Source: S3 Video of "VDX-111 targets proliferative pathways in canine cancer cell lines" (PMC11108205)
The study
The authors test VDX-111 (AMPI-109), a vitamin D derivative, on a panel of 30 canine cancer cell lines, measuring survival, growth, cell death and migration, and comparing drug response with gene expression and signalling.

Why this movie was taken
It is one of three live-imaging movies, each of a different canine line under the same treatment. This one shows DH82, a canine histiocytic sarcoma line, in 100 nM VDX-111. Cells carry NucLight Red (red), which the authors count to follow cell number. The medium contains 100 nM YOYO-1 (green), a cell death indicator. The single panel overlays red and green on a grey transmitted-light image from an IncuCyte Zoom. Cells were plated at 1000 per well in a 96-well plate and left overnight to attach before the drug was added. Images were taken about every 6 h; the printed clock runs from day 0, 0:00 to day 2, 23:00 (71 h). Field 1.70 x 1.27 mm, scale bar 300 µm. The paper does not explain the diffuse green at the image edges. No untreated control is shown in this file.

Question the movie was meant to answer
Over about three days in the drug, what happens to the number of DH82 cells, and do cells die?

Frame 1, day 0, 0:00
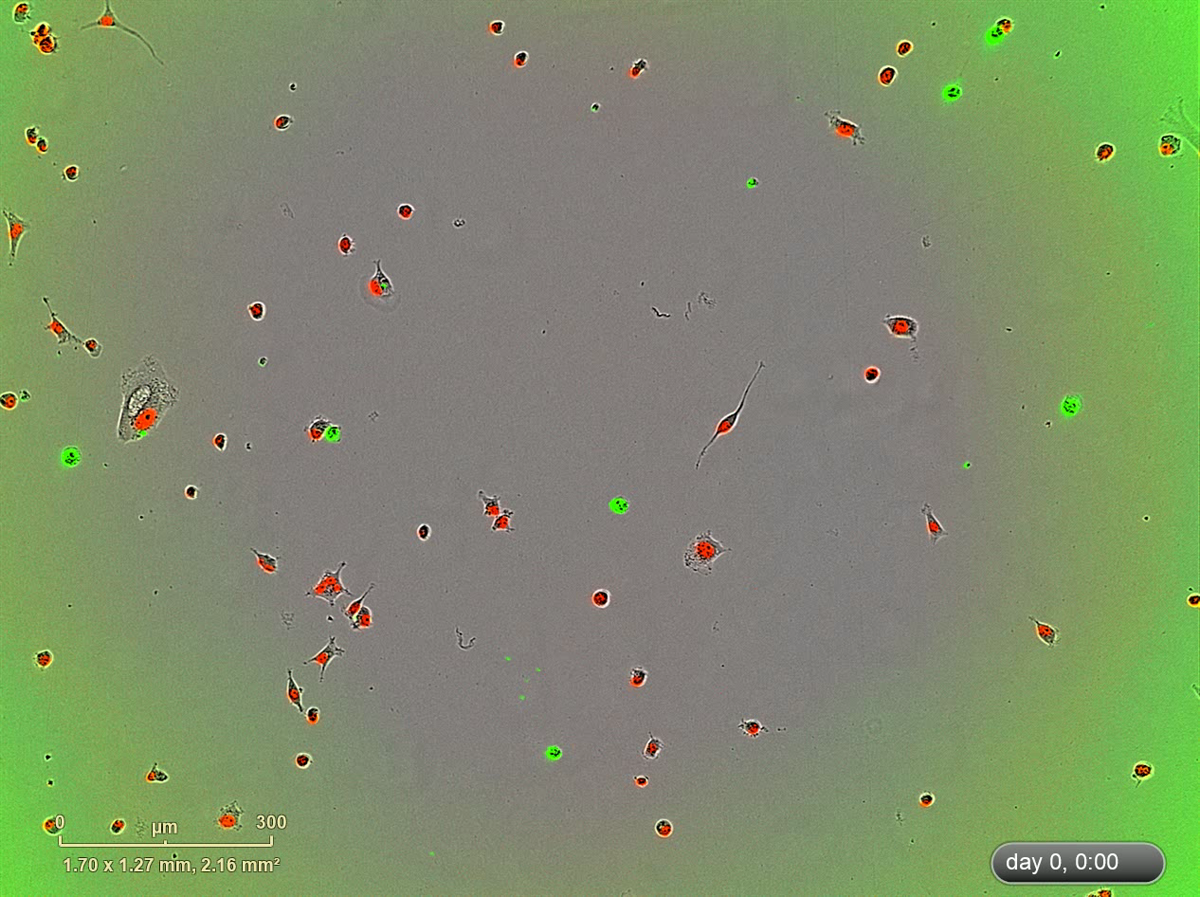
DH82 cells come from a canine histiocytic sarcoma and keep many macrophage traits: they adhere, extend processes, crawl, engulf debris and vary widely in size, with some multinucleate forms. Each living cell holds NucLight Red in its nucleus, so the label counts cells. YOYO-1 cannot cross an intact membrane; it lights up on binding DNA once the membrane fails, so it marks late death by any route, not apoptosis specifically. The experiment asks whether 100 nM VDX-111 stops division, kills cells, or both.

At the start the population is sparse, roughly 55 to 65 NucLight-positive cells, with ample room to divide. Many are still small and round, perhaps incompletely spread after overnight attachment, while others are spindle-shaped, stellate or broadly flattened. One very large cell has a vacuole-like region beside its nucleus, in keeping with a macrophage lineage.

Fewer than ten cells are strongly YOYO-1 positive, and most have little or no NucLight signal, as expected if the protein leaks out through a ruptured membrane. These deaths probably reflect plating or handling, since the drug has had little time to act. One corpse touches a living cell, but engulfment cannot be judged from one frame. The diffuse YOYO-1-channel haze at the margins is background, not death.

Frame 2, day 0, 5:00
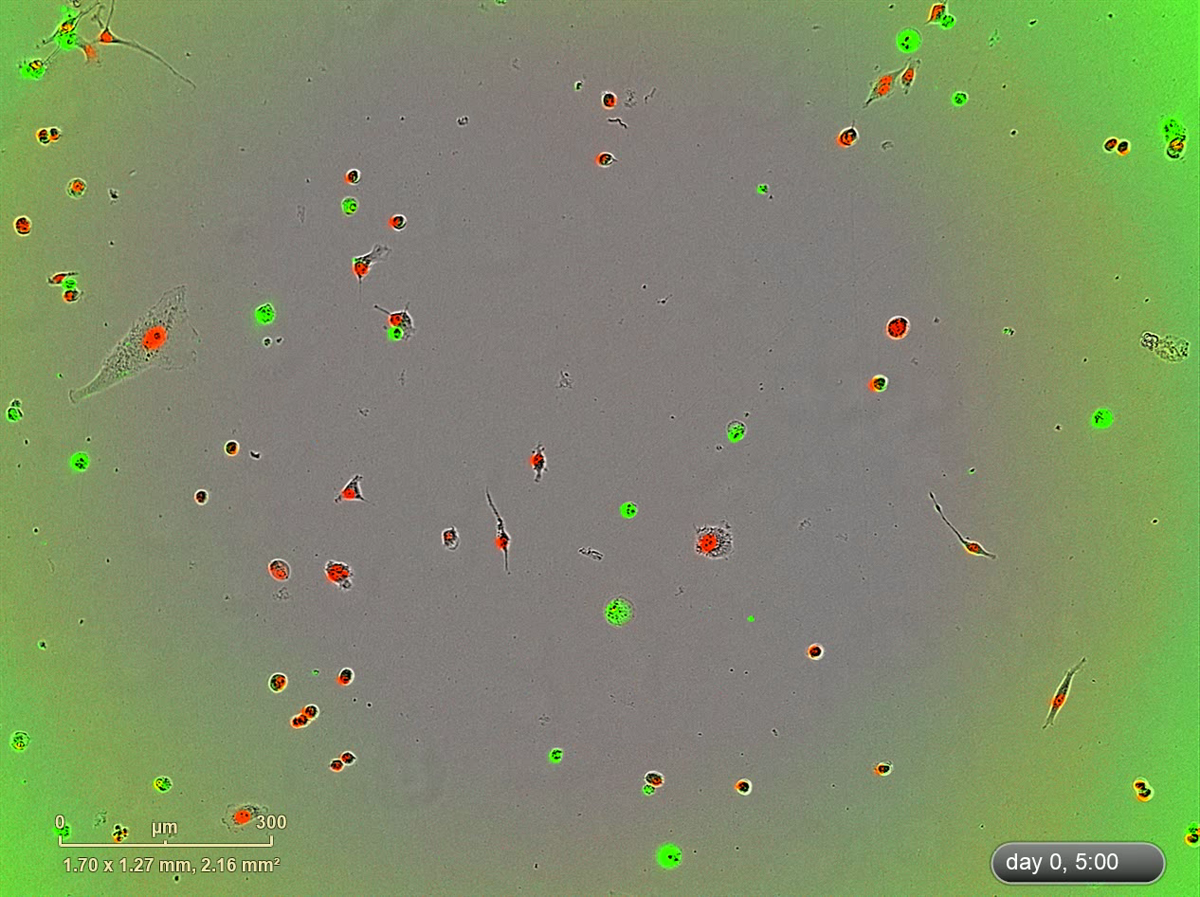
Death is now far above its starting level: compact YOYO-1-positive bodies have roughly tripled, to 25-30, while NucLight-positive cells number roughly 45 to 55, so the population is shrinking. Several new corpses lie where round NucLight-positive cells sat before, one just above the giant cell's former position and another near the field centre. The central one has ballooned from about 30 to 40 µm and lost most of its nuclear label, as expected when a failed membrane lets water in and nuclear protein out.

Not every round cell is one that never spread. At least two cells that were spread at the start, one at right of centre and one at left, have drawn in and rounded up, still NucLight-positive. Drug, plating stress or mitosis could each do this; an untreated control would be needed to tell.

Survivors remain motile. The giant cell has elongated to over 200 µm and its vacuole-like region is gone, so its cytoskeleton and adhesions still work. A multinucleate stellate cell has instead retracted its processes. Another living cell has a YOYO-1-positive body pressed against it, probably being dragged or engulfed. Close pairs of small cells could be recent daughters, but a gap of hours cannot distinguish division from contact.

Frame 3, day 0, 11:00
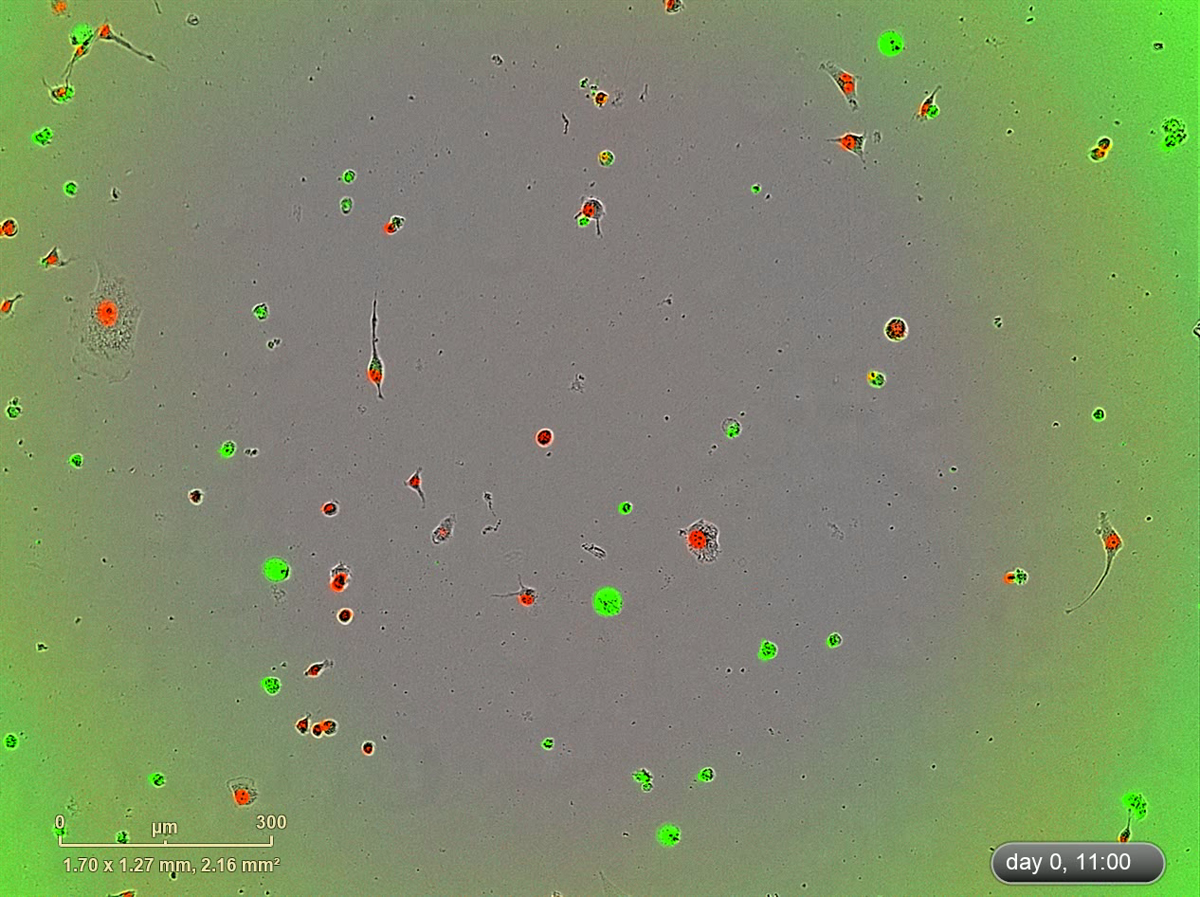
Cell loss continues faster than any replacement: NucLight-positive cells have fallen to roughly 40, while YOYO-1-positive bodies have risen to about 35, a smaller step than in the first 5 h. New deaths fall mostly on round cells. Several that held nuclear label now show YOYO-1 instead at nearly the same spot. The one left of the clumped cell was spread at the start and round 5 h later; it has now swollen to about 40 µm and filled with dye. In that cell rounding was a step towards death rather than a failure to attach. Rounding is not always fatal, since a round cell at upper right now appears stellate.

Corpses also change. Some older ones have shrunk and dimmed, probably through DNA breakdown or leakage, while the large one near the centre has brightened as dye reaches more DNA.

Spread survivors keep crawling. The giant cell has moved about 70 µm and broadened its thin lamella. A spindle cell near the earlier corpse-carrying cell holds faint YOYO-1 signal beside its nucleus, possibly engulfed debris, but its identity is uncertain across 6 h. Without a control, drug and plating stress remain inseparable.

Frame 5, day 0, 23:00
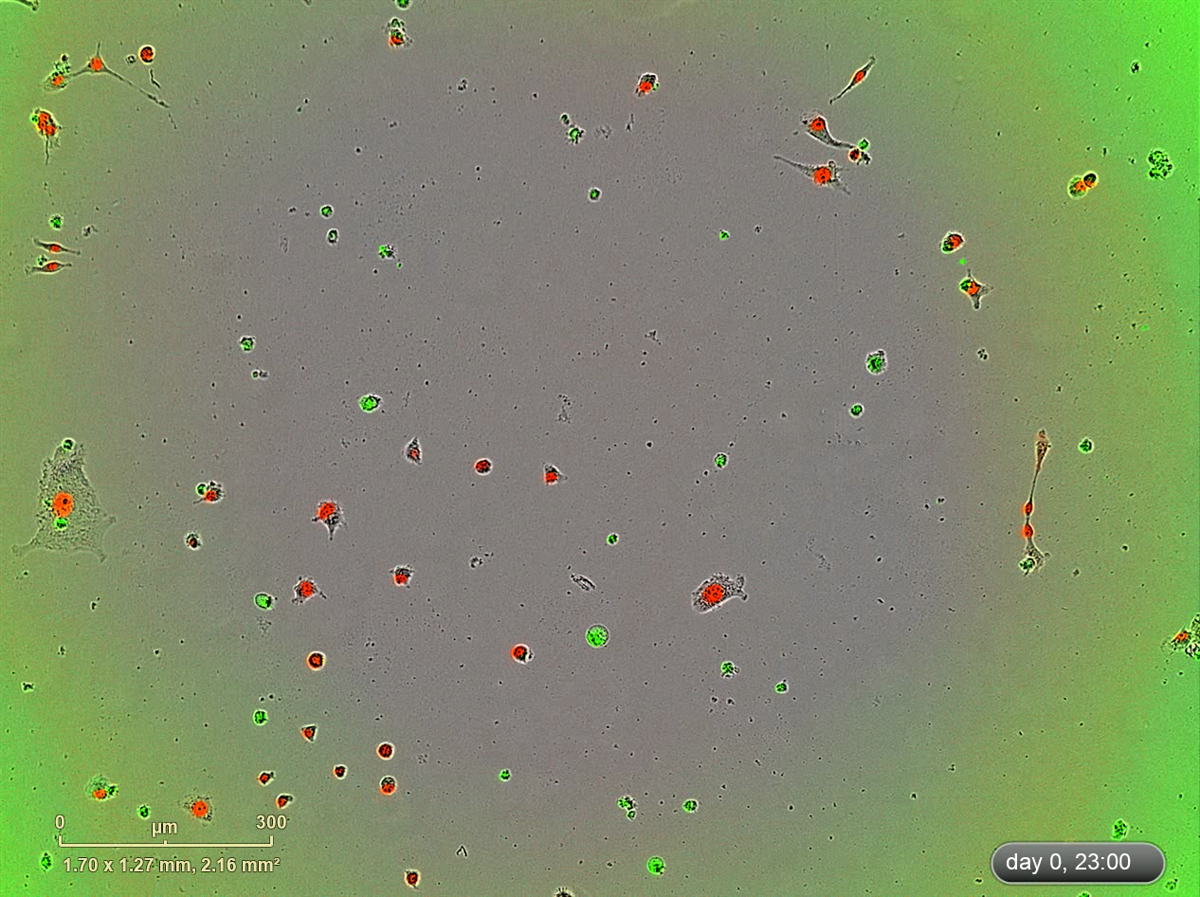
The early loss has levelled off: roughly 40 DH82 cells still carry NucLight, about as many as 12 h ago, and YOYO-1-positive bodies remain near 30-35. Some turnover continues. The large round cell at right of centre and the spindle cell at left of centre both lose NucLight and become YOYO-1 positive, the spindle cell after retracting and rounding. The large one had also been spread at first and then stayed round for at least 6 h before its membrane failed, so rounding can precede rupture by hours and spreading gives no full protection. The spindle cell's earlier YOYO-1 patch may have signalled damage rather than a meal.

Division probably offsets these deaths. The round cell near the centre gave way to a close pair that has since separated, and paired nuclei at both side margins could also be daughters. So 100 nM VDX-111 has probably not stopped the cycle in every cell.

The giant cell has crawled over 200 µm onto a corpse; YOYO-1-positive bodies now lie beside its nucleus and at its edge, suggesting engulfment, though they could be resting on top. Older corpses are dimmer, probably as their DNA degrades or disperses.

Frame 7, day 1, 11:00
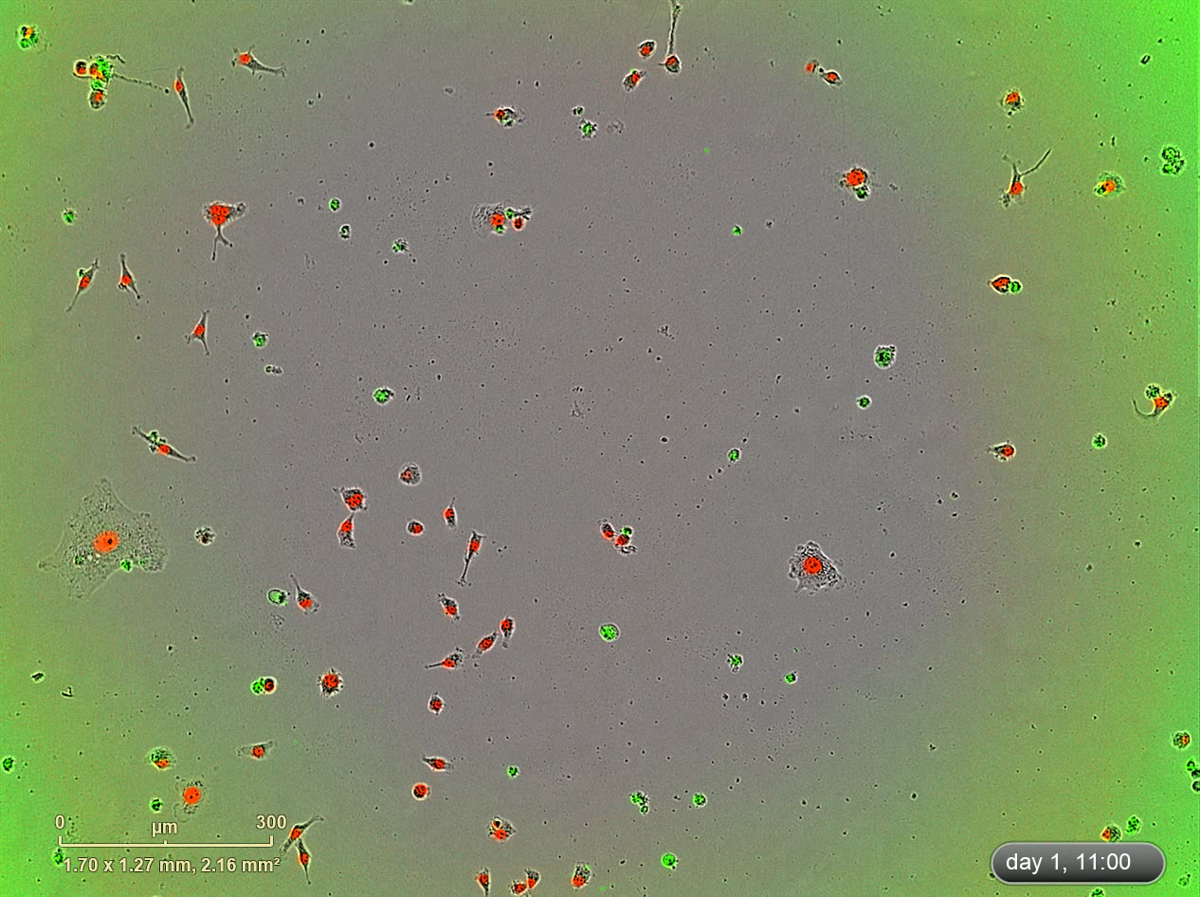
DH82 cells are now increasing. NucLight-positive cells rise from about 40 to 55, while YOYO-1-positive bodies stay near 30, mostly older corpses. Division is probably outpacing death, although migration from outside the field could add to the count. The best case is a round cell below and left of the field centre: it became two touching round cells, which then elongated and moved apart, as expected of mitotic rounding followed by daughters respreading. So 100 nM VDX-111 has not blocked the cycle across the population, though slowing cannot be judged without a control.

Many small round cells in the lower-left cluster have given way to spindle or stellate cells. Rounding alone therefore does not forecast death: some round cells were still settling in or were dividing.

The giant cell crawled down and partly back, and its YOYO-1-positive bodies travelled with it. That means they are carried, either engulfed or stuck to the surface, rather than merely passed over. A spindle cell just above it also appears to have dragged a corpse along.

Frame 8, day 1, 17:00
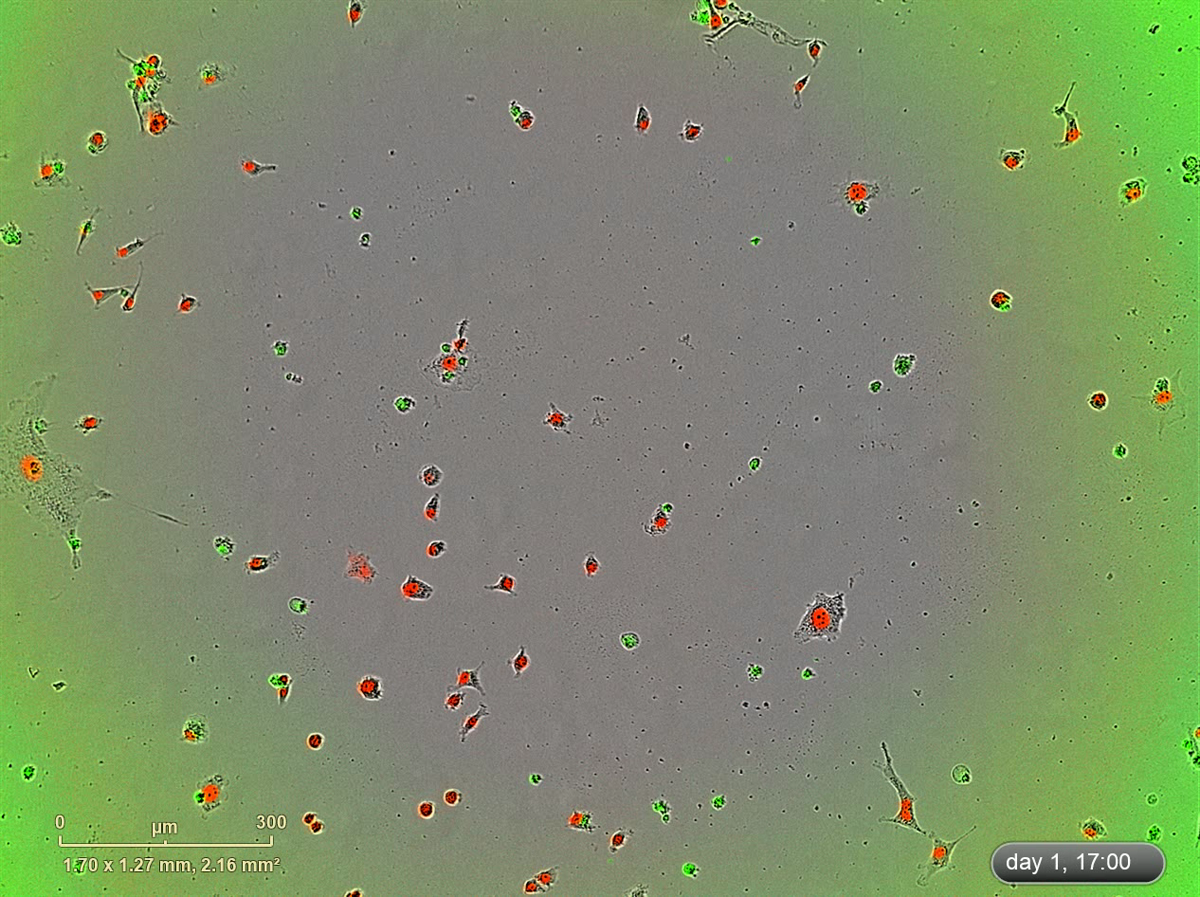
DH82 survivors are still gaining slowly on death: NucLight-positive cells number roughly 65, against 55 six hours ago, while YOYO-1-positive bodies remain near 30. Division may contribute, but close round pairs near the bottom could also be neighbours meeting. Two large elongated cells now occupy the lower-right corner, where none were before, and probably crawled in, so immigration explains part of the gain. Death goes on too: a small, dim, unspread cell beside the giant cell's track has turned YOYO-1 positive, long after the early wave.

Motility remains strong under the drug. The giant cell crawled nearly 200 µm, leaving a long, thin tail, probably where rear adhesions released slowly; one YOYO-1-positive body followed in a trailing process. A broad cell left of centre also travelled about 200 µm and now holds three such bodies rather than two. A corpse near its likely path has vanished, so it was probably collected, consistent with macrophage-like scavenging, which would make corpse counts underestimate cumulative death.

One cell nearby shows NucLight spread through its body without YOYO-1, perhaps from nuclear envelope failure before plasma membrane rupture, though mitosis is possible.

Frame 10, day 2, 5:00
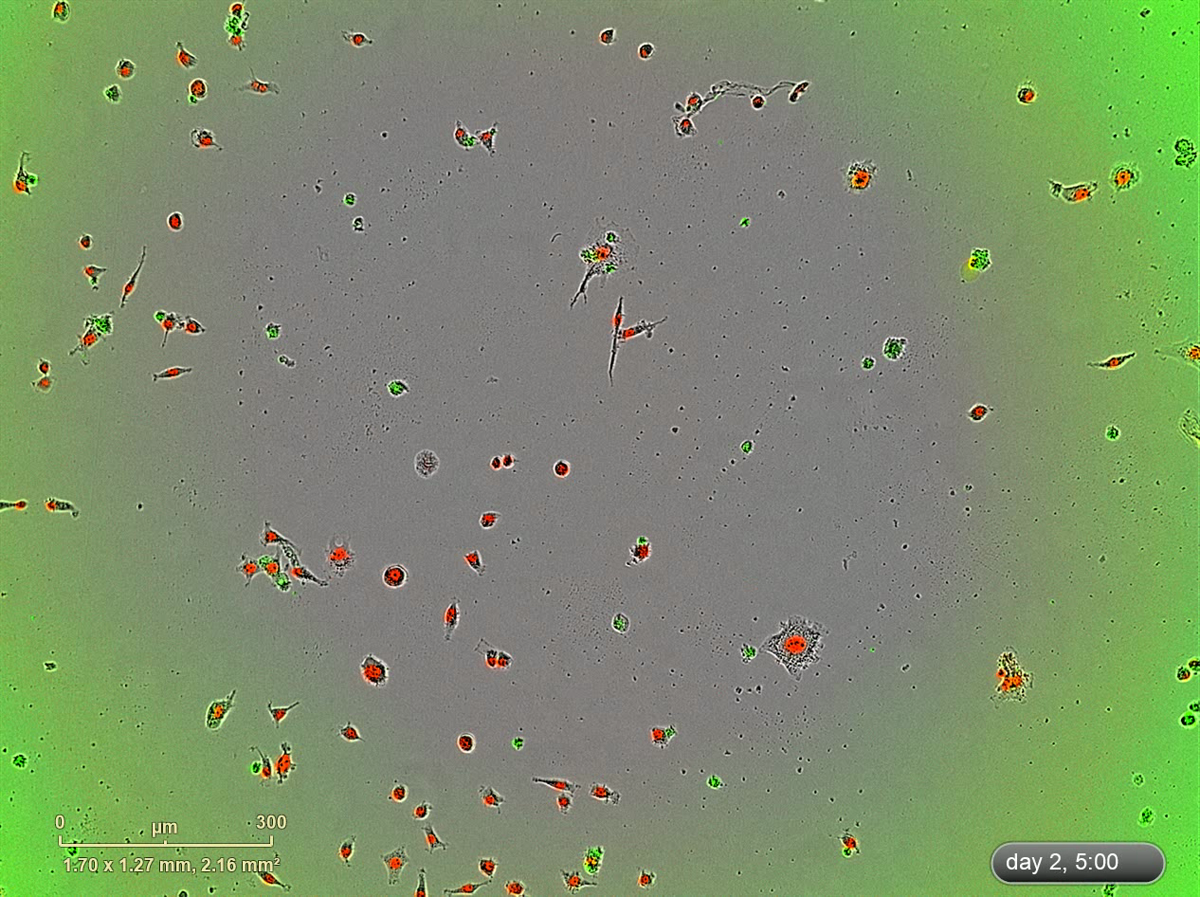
DH82 cells are now clearly outgrowing their losses. NucLight-positive cells rise from about 65 to roughly 85 in 12 h, well above the starting count, while YOYO-1-positive bodies stay near 30. Division probably drives much of this: below the field centre, a round cell gave way to a touching pair close to the same spot. Immigration may still contribute, though the giant cell itself crawled out at the left margin.

Death continues at a low rate. A cell at right of centre that held a YOYO-1-positive body probably ruptured, its NucLight giving way to YOYO-1 signal. A round granular cell left of centre lost nearly all its faint NucLight without gaining YOYO-1, so neither marker counts it; it may be alive with a fading reporter.

Corpses are increasingly found on living cells: about half of the YOYO-1-positive bodies now touch a NucLight-positive cell, against a fifth at 11 h. The broad cell crawled over 200 µm with its cargo, and scavenging by many such cells would explain the trend.

The cell with diffuse NucLight survived, flat and YOYO-1 negative, with its label again concentrated in a nucleus, which argues against dying. The two large lower-right cells apparently merged into one clump; fusion and simple overlap look alike here.

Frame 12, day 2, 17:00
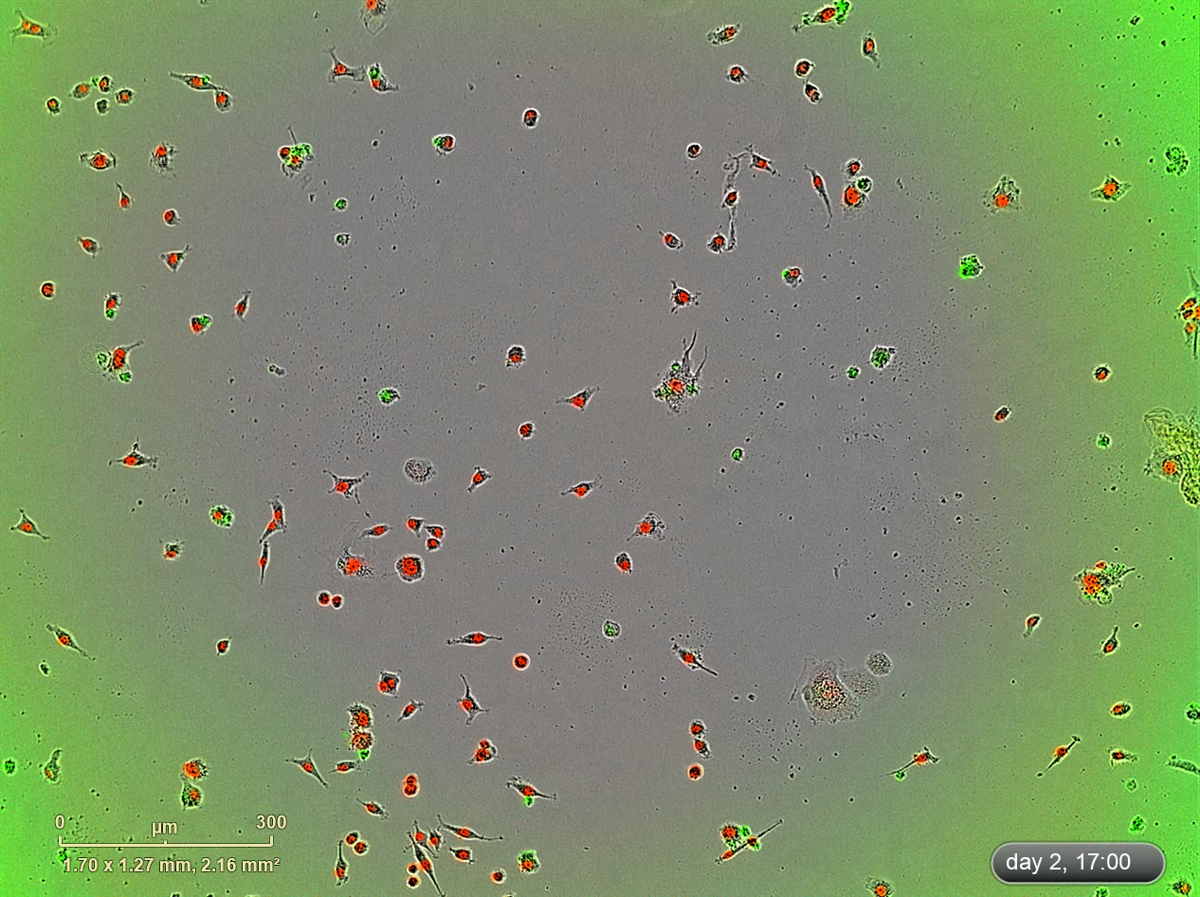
DH82 growth is now outrunning death by a wide margin under the drug: NucLight-positive cells rise from about 85 to roughly 115-120, about twice the starting number, while YOYO-1-positive bodies stay near 30. Division probably supplies most of the gain. Below and left of the field centre, a round cell became a tight cluster. Nearby, two large cells lie stacked where one lay 6 h before, but the lower one touches a corpse that a neighbouring round cell held earlier, so they may simply have met. Crawling across the field edge also contributes, as with the broad cell at the right margin.

Not every division may succeed. The broad flat cell at lower right most likely drew up into the refractile sphere about 50 µm wide seen there, its NucLight dispersed as in mitosis, then reflattened with dim, speckled NucLight, beside two bodies with little or none. None gained YOYO-1. A failed or multipolar mitosis would fit, though early death remains possible. The granular body left of centre is different: it held faint nuclear label a day earlier and lost it gradually, so it is not a fragment shed without a nucleus.

The scavenging cell still carries its corpses.

